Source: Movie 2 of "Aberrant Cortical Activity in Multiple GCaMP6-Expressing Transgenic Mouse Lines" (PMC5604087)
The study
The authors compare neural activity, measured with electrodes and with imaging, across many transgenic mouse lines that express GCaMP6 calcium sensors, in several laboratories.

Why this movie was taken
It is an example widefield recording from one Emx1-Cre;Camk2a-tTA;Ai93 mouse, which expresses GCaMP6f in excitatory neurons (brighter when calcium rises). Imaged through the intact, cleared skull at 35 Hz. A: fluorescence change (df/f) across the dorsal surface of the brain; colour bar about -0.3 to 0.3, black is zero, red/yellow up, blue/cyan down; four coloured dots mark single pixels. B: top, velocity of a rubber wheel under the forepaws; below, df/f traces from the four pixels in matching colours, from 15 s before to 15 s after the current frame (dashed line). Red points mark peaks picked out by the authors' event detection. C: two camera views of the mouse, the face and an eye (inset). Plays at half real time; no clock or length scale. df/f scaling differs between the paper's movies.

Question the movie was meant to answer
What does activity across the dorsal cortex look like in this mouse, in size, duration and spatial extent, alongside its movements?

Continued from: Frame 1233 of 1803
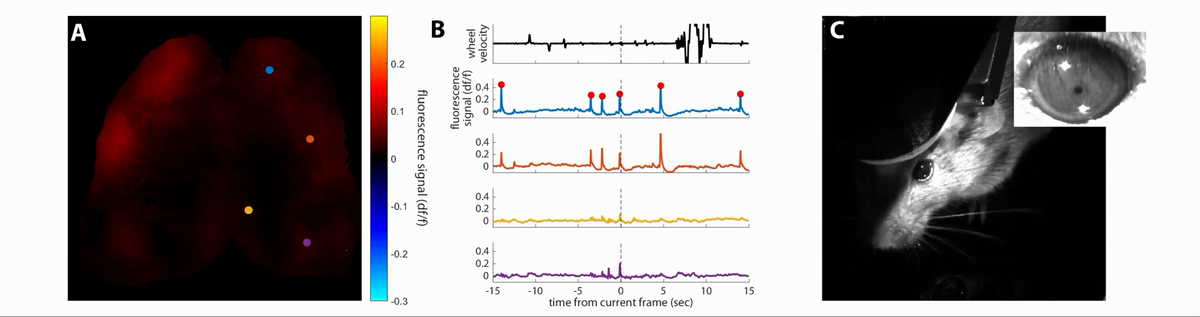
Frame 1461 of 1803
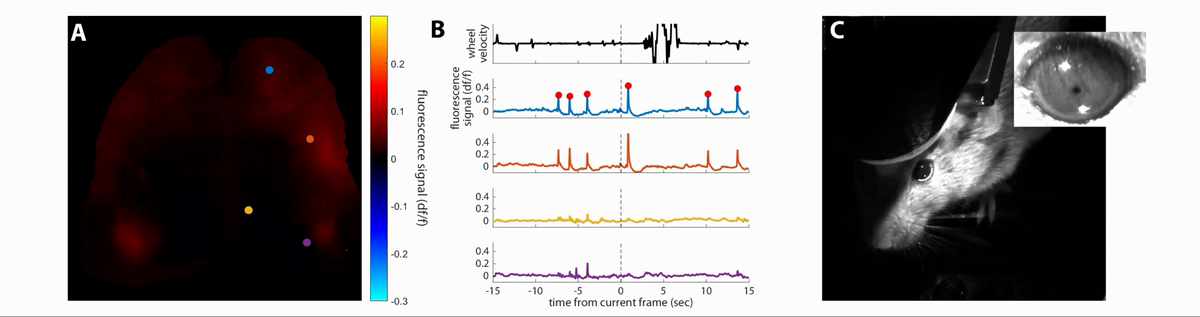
The cortex goes through a trough after the third burst, then its excitatory neurons rebuild weak activity region by region. By about 0.6 s nearly the whole surface is near -0.05 df/f; by 1.3 s posteromedial cortex has recovered, while frontal and lateral cortex, where the burst was strongest, stays negative. That order fits either lingering local inhibition or added blood absorption.

Activity returns beside the midline posteriorly at about 1.6 s, and at about 1.8 s a broad, weak rise of about 0.03–0.05 fills central and posterior cortex, mainly of one hemisphere, while frontal cortex remains near or slightly below zero. It fades by 2.5 s without becoming a burst, so even extensive activity need not trigger one. Small lateral and frontal patches follow until about 3.2 s. Now frontal, lateral and posterolateral areas of both hemispheres brighten, to about 0.06 at their hottest, as the whiskers and snout shift, so this is probably sensorimotor activity.

The traces place the next burst about 0.8 s ahead, exceeding 0.5 at the lateral site, and vigorous wheel movement well over a second after it. The wheel is nearly still and the pupil small.

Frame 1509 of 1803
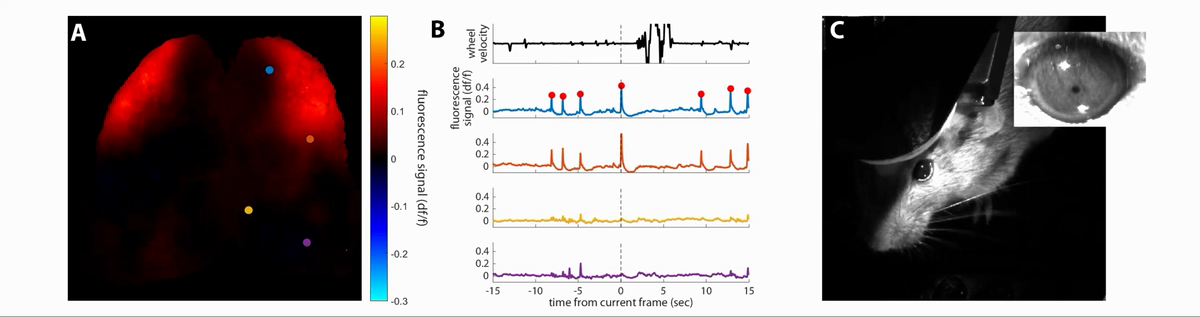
Excitatory neurons drop out of the sensorimotor activity, fall quiet, then enter the largest burst so far at the lateral site. The earlier rise fades within about 0.25 s, and by 0.4–0.5 s frontal and lateral cortex of both hemispheres sits slightly below baseline. The last burst was nearly 5 s ago, so this dip is not a fresh post-burst trough; its quick onset suggests a brief lull in firing, though slower blood changes could contribute.

About 0.13 s ago, central and posterior cortex of one hemisphere lit up weakly while frontal cortex stayed negative. Now anterolateral cortex of both hemispheres has jumped to about 0.15 df/f and that patch has dimmed. It may have helped trigger the burst, but the bilateral onset does not grow outward from it.

The traces peak almost at once, near 0.4 frontally and above 0.5 laterally, with almost nothing at the two posterior sites. The face is nearly still until now, when the whiskers and snout start to shift with the burst. Vigorous wheel movement begins about 2 s later and contains no bursts, so bursts are not simply stronger movement activity.

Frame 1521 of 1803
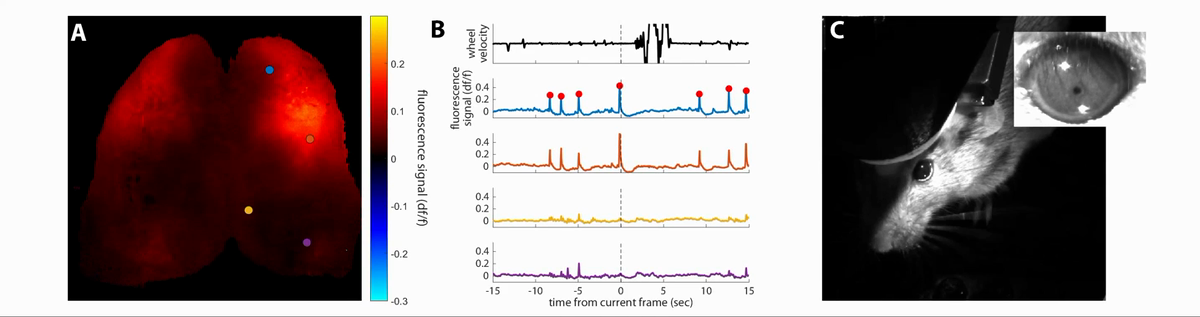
The cortex fires its largest burst so far at the lateral site, and most of the calcium signal is gone within about 0.2 s. By roughly 0.03 s, excitatory neurons across frontal and lateral cortex of both hemispheres reach the 0.3 df/f limit of the map, with no visible one-sided start. By 0.13 s the medial frontal margin has begun to fade, while central cortex has risen above 0.2, the midline to about 0.1 and posterolateral cortex to about 0.06. This suggests weak backward and medial recruitment, though light scattered from such a bright territory could contribute. The two posterior sites stay almost silent, so the spread stops short of most posterior cortex.

The steep fall again happens within about 0.03 s, so uneven video timing probably exaggerates it. A residue near 0.2 persists around and in front of the lateral site in one hemisphere, probably where firing was strongest or lasted longest.

The whiskers fan out and the snout shifts by 0.13 s, while the wheel stays still and the pupil small. Even this strong discharge therefore produces no immediate paw movement.

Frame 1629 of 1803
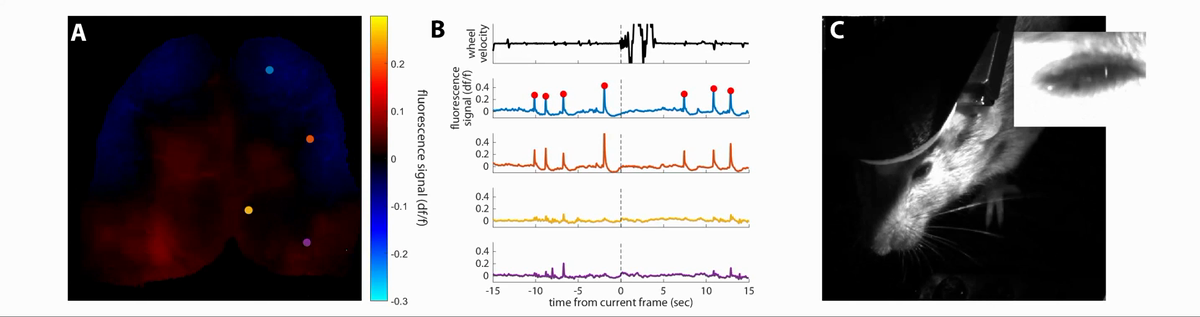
The cortex sinks into a deep post-burst trough, then its central and posterior excitatory neurons activate as the mouse blinks and starts moving the wheel. By about 0.3 s frontal and lateral cortex is slightly negative while posterior cortex stays weakly positive. From 0.6 to 1.2 s nearly the whole surface is negative, to about -0.06 df/f frontally and -0.09 around the lateral site, where the burst was strongest. Fine branching lines stand out there as more negative, resembling surface vessels, and much of this fine pattern recurs from the earlier troughs. This strengthens the case that added blood absorption contributes, though a firing pause may still shape the early phase.

Recovery begins posteriorly and near the midline by 1.5 s. Within the next 0.3 s, paired central patches reach a few hundredths of df/f and posterior cortex up to about 0.05, leaving frontal and lateral margins negative. The pattern recalls the earlier wheel-linked responses, so it probably combines limb somatosensory and broader movement-related activity; the blink could alter visual input too. The snout shifts and a forepaw lifts, but eyelid closure hides the pupil, so arousal cannot be judged.

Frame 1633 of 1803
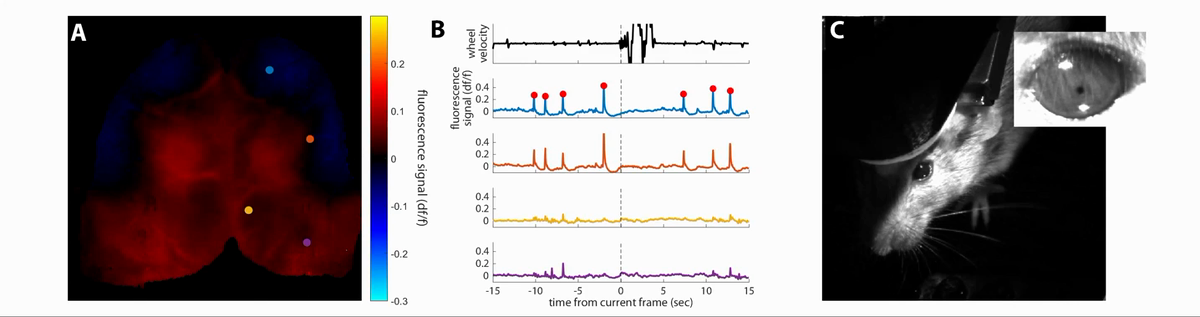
The paired central areas and posterior cortex strengthen together within about 0.07 s as wheel movement begins. Excitatory neurons in the central patches rise from about 0.01 to 0.04 df/f on average, near 0.08 at the hottest points, in both hemispheres. That is too fast for a blood response, so a volley of firing probably drives it, although slight brain motion could sharpen local edges and a faint line along the midline also brightens. The patches' position and bilateral timing still suit limb somatosensory or adjoining motor cortex, receiving touch feedback or movement-related input.

Posterior cortex of both hemispheres brightens as well, while paramedian patches around the posteromedial site stay weaker. Frontal and far-lateral cortex becomes less negative without turning positive, so the last burst's territory is still recovering. This is almost the reverse of a burst's layout, and detection does not mark it.

The eye has reopened, so returning light could feed the posterior rise. The pupil is still small, so no rise in arousal is visible yet.

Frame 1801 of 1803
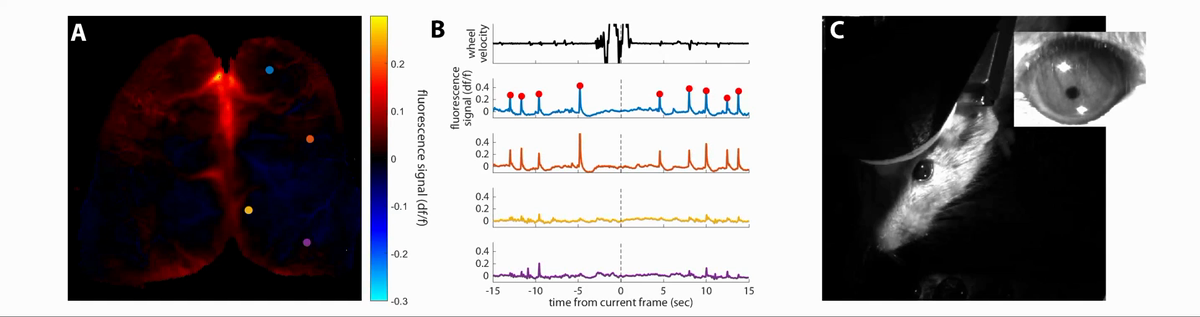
The mouse now runs the wheel vigorously, and the dominant signal becomes vascular-looking rather than a cortical burst. The paired central and posterior activity persists for about 0.7 s, through a second blink, then mostly fades by 0.9 s. A midline streak with tapering side branches emerges, nears 0.3 df/f by 1.9 s, then roughly halves and brightens again within the last second. Its layout matches the superior sagittal sinus and draining veins, so reduced blood absorption or brain displacement probably exposes more fluorescence there. In other work, dural vessels narrow during locomotion (PMC4181491), and haemoglobin falls early in midline draining veins before it rises in cortical vessels (PMC11931294); the shallow negative posterior and lateral cortex, with branching lines, would fit that later rise. The faint midline rises seen earlier may therefore be partly vascular.

The pupil starts widening about 0.4 s after the last note and by 1.5 s is about 1.6 times its resting diameter, a far larger dilation than the brief one around the first wheel deflection. Arousal has therefore probably risen strongly. Frontal cortex is now weakly positive, but all four traces lack bursts throughout the running. Bursts resume about 4.5 s ahead, after the running ends, so this active state may suppress them, though one bout cannot prove it.

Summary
Excitatory neurons across this mouse's dorsal cortex alternate between weak regional activity, usually about 0.1 df/f or less, and brief synchronous bursts. The wheel-trace clock gives about 60 frames per second, so the movie spans 30 s.

Six bursts occur, near 3.5, 6.5, 17.0, 18.3, 20.4 and 25.2 s. Each starts almost together in frontal and lateral cortex of both hemispheres, probably aligned by callosal or shared subcortical input, and mostly fades within about 0.2 s. Posterior recruitment varies: nearly absent at 6.5 and 17.0 s, widespread at 20.4 s. Smaller synchronous events also occur: anterolateral at 7.9 s and bilateral posterior, about 0.1, at 19.1 s. A trough follows each burst, typically about -0.05 df/f and near -0.09 laterally after the largest. It probably mixes reduced firing with added blood absorption, yet does not prevent the next burst.

Between bursts, patches come and go, some probably sensorimotor; paired central patches recur with each of three small wheel deflections. From about 27 s, vigorous wheel movement brings similar central and posterior activity, then strong pupil dilation and a vascular-looking midline signal, without bursts.

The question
Partly answered. Large events reach about 0.2 to over 0.5 df/f, last roughly 0.2 s apart from their troughs, and cover frontal and lateral cortex bilaterally, with variable posterior spread (frames 205–217, 389–401, 1017–1029, 1097–1109, 1221–1233, 1509–1521). The traces mark 15 irregular events over about 60 s. Other activity is usually weaker, slower and regional (481, 941, 1461).

Wheel movement and bursts separate both ways (401, 713, 1801). Facial movement is tied to bursts: on average the face is quieter than usual in the 0.3 s before them, and whiskers and snout move more than usual in the 0.13 s after every peak. In five of six the movement jumps within 0.07 s of the burst's rise, and at 17.0 s it starts about 0.1 s earlier, so which leads is unresolved. One mouse, uneven video timing and no apparent blood correction limit exact durations and slow signals. The movie alone cannot show whether bursts are pathological.

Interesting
1. The bursts may be epileptiform-like discharges. They are steep, bilateral and distinct from movement-related activity, and the legend of the paper's companion movie calls the marked events epileptiform. I am moderately confident. Simultaneous local field potential and spike recordings would test it, as would imaging other GCaMP6 lines and mice whose expression was delayed with doxycycline.

2. Raised arousal, more than running itself, may suppress bursts. The two longest burst-free gaps, about 10 and 9 s, contain the small wheel deflections with a pupil widening of about a fifth, and the running with a widening of about 1.6-fold. In the paper's companion recording from this genotype, bursts stop about 6 s before the wheel moves and stay absent for at least 31 s, so running cannot be the whole cause. There the pupil widens clearly only around running, so pupil size does not explain the stop either. Confidence is low. Many bouts, pupil tracking and arousal induced without running would test this.

3. Non-neuronal signals may shape this map. The midline streak in frame 1801 resembles the sagittal sinus, and a similar streak appears during running in the companion recording. A fine branching pattern recurs across all six troughs and partly resembles the running map. In other work, fluorescence from GFP, which does not report activity, also changes at locomotion onset (PMC12119086). I am fairly confident of a vascular or displacement contribution, less so about how much of each trough is blood. Reflectance imaging, excitation near 405 nm, GFP-only control mice and electrodes would separate blood, motion and firing.

